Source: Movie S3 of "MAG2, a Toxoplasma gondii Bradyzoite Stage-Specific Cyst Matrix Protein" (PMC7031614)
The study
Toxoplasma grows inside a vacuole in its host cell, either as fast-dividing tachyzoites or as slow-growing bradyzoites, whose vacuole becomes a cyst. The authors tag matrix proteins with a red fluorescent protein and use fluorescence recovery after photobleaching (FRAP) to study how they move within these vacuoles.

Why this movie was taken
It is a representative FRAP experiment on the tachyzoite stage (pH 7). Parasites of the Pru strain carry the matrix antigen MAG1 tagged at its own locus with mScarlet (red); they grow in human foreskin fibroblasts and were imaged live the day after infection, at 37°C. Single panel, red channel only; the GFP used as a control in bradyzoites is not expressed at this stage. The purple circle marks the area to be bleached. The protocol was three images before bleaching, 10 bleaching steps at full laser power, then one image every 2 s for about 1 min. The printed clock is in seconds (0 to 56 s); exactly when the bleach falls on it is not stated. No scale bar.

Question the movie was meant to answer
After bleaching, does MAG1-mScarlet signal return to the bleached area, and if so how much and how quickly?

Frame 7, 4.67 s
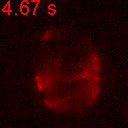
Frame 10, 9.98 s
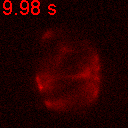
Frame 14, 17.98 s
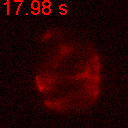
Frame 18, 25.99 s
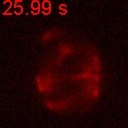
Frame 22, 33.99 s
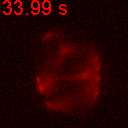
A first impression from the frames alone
MAG1 recovery stops at a border just beyond the pocket, so the near-edge cap may be a separate or poorly connected compartment. Before the bleach, a faint arc of MAG1 haze joins the nearest edge patch to the pocket region. After the bleach, haze returns on the interior side of the pocket and along the line from the pocket to the far margin. The cap beyond it stays dark, and its edge patch does not gain by 56 s. The notes measure about 70% return on the interior-facing side of the bleached area, about 40% on the side facing the near edge, and none in the patch. The recovered MAG1 therefore seems to outline a smaller vacuole with the patch outside it. A free protein in one open lumen should also flow into a patch that lost about 40%, since the refilled pocket lies close by. Possible causes are a parasite plugging the passage, MAG1 held on membrane or in granules inside a parasite, or a second small vacuole pressed against the first. The background does not mention sub-compartments with different exchange within one tachyzoite vacuole.

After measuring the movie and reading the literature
Uneven MAG1 recovery; a separate cap is unproven
In the single tachyzoite vacuole filmed, a bleached Toxoplasma protein returns more strongly on the inner side of the spot than at the vacuole's outer rim, but slow drift plus protein that stays put explain this at least as well as a hidden wall would.

First, the limits: one tachyzoite vacuole, one plane, one colour, no second movie of this stage. The tests that would prove a separate compartment (membrane marker, z-stack, bleaching the patch alone, an inert secreted protein) cannot be run here.

A tachyzoite vacuole is a crowded sac. Secreted MAG1 fills gaps between parasites as bright pockets, rim patches and dim haze. A pocket near one rim was bleached. The first reader saw the signal return inside and stop at a border, and suggested that the rim cap is a separate compartment.

The unevenness is real in this vacuole. The inner third of the circle climbs from 0.19 to 0.67 of its starting value, the outer third from 0.17 to 0.35, and the arc beyond from 0.26 to 0.32. The patch goes from 0.56 to 0.49, in step with the unbleached half. The cap is not inert: it gains in the first ten seconds, then stalls.

The border is less secure. The cap side creeps 1.0-1.75 pixels inward. Correction leaves about 0.57 against 0.39, and whether the profile is a step or a slope depends on the drift value chosen.

The expectation that the patch should refill is weak. For the first half of the movie the patch stood above the pocket, so nothing drove MAG1 into it. Late, the pocket does pass it (0.59 against 0.50) without a clear refill, which counts mildly for retention or isolation.

Diffusion fits say that something local remains. Uniform diffusion fails (3.65). A sealed wall at the pocket's outer flank helps (1.35). A larger retained share of MAG1 in the cap, with no wall, does slightly better (1.18), and this order holds at 4 of 4 drift settings. It also keeps the patch steady as observed, whereas a closed, freely mixing cap should drain the patch into the arc. Against my reading: retention has one more parameter, its best form also changes abruptly at the pocket flank, and a gradual version (1.77) is worse than the wall.

In bradyzoite movies, the rim side ends dimmer in 3 of 3 with tagged matrix proteins and not with soluble mScarlet, but the gain itself is lower in only 1 of 3, so this is no repeat.

Fig. 3C shows this vacuole and plots only the averaged circle; the paper reports 61.72% immobile. Cytosolic FRAP has shown exchange within but not between vacuoles.

Seen: uneven recovery, drift, a steady patch. Untested: the cause. Local retention is the better inference; a sealed wedge stays possible at about 15%.

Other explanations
1. Constriction or near-sealed lumen at the pocket's outer flank: about 22%. For: wall at row 43 improves on uniform in 4 of 4 drift settings; 3 of 3 null vertical walls do not (3.67, 5.45, 9.14 vs 3.65); a sealed wall at row 40 beats a 10%-leaky one (2.31 vs 3.34). Against: matched or beaten by retention without a wall; it predicts patch draining that is not seen; its best place is inside the bleached circle, not between pocket and patch.
2. Drift or focus alone: about 10%. For: motion removes a third to a half of the contrast. Against: 0.56-0.58 vs 0.38-0.40 remains after in-plane correction. Axial drift cannot be tested.
3. Second small vacuole: about 8%. For: the patch protrudes, does not clearly gain, and does not exchange with the arc. Against: for half the movie there was no gradient into it; no membrane marker.
4. Patch MAG1 on membrane or inside a parasite: a form of the best explanation, not separable with one colour.

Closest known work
PMC7031614 (opened, source), nearest: same vacuole and protein, incomplete recovery with a large immobile fraction. What is left as new: only that recovery is uneven across the circle in this one vacuole.
PMC5477499 (opened by keyword): cytosolic GFP FRAP exchanges between tachyzoites of one vacuole and not between independent vacuoles of one host cell. Same logic, but parasite cytosol, not vacuole lumen.
PMC5375643 (opened by keyword): cytosolic FRAP between parasites and a stable F-actin network in the vacuole; not a lumen protein.
PMC8262993 (opened by keyword): MAG1 in the tachyzoite matrix and exported; no FRAP passage returned.
PMC12345231 (opened by keyword): GRA1 in the vacuole; no FRAP or diffusion match.
PMC6796980 (not opened): search listing only.
No lumen FRAP paper on sub-compartments of a tachyzoite vacuole appeared in 7 title/abstract searches.

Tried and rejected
- Repeated frames 1-3 excluded; no saturation after frame 3 (maximum 243).
- Global drift corrected (about 1.3 px in x); residual cap drift tested at 0, 1.0, 1.25, 1.75 px.
- First model starting at frame 7 hit the edge of its imaging-bleach grid and missed the frame 7-8 jump; it favoured a wall at row 40 (37 vs 54). Replaced, but it went against my reading.
- A check without a no-wall alternative also favoured a wall (uncorrected 2.1-2.3 vs 5.7). Adding retention removed that preference.
- Withdrawn from my first version: "recovery is poorer at the rim in other matrix-protein movies" (gain lower in 1 of 3); a count of 8 searches (it was 7); the uniform model's late patch value (0.48 vs 0.50) as proof of connection, since that model misses the earlier times (0.48, 0.47 vs 0.55, 0.56).
- Constant immobile haze (1.92) and slower diffusion in the cap (2.38) fit less well.

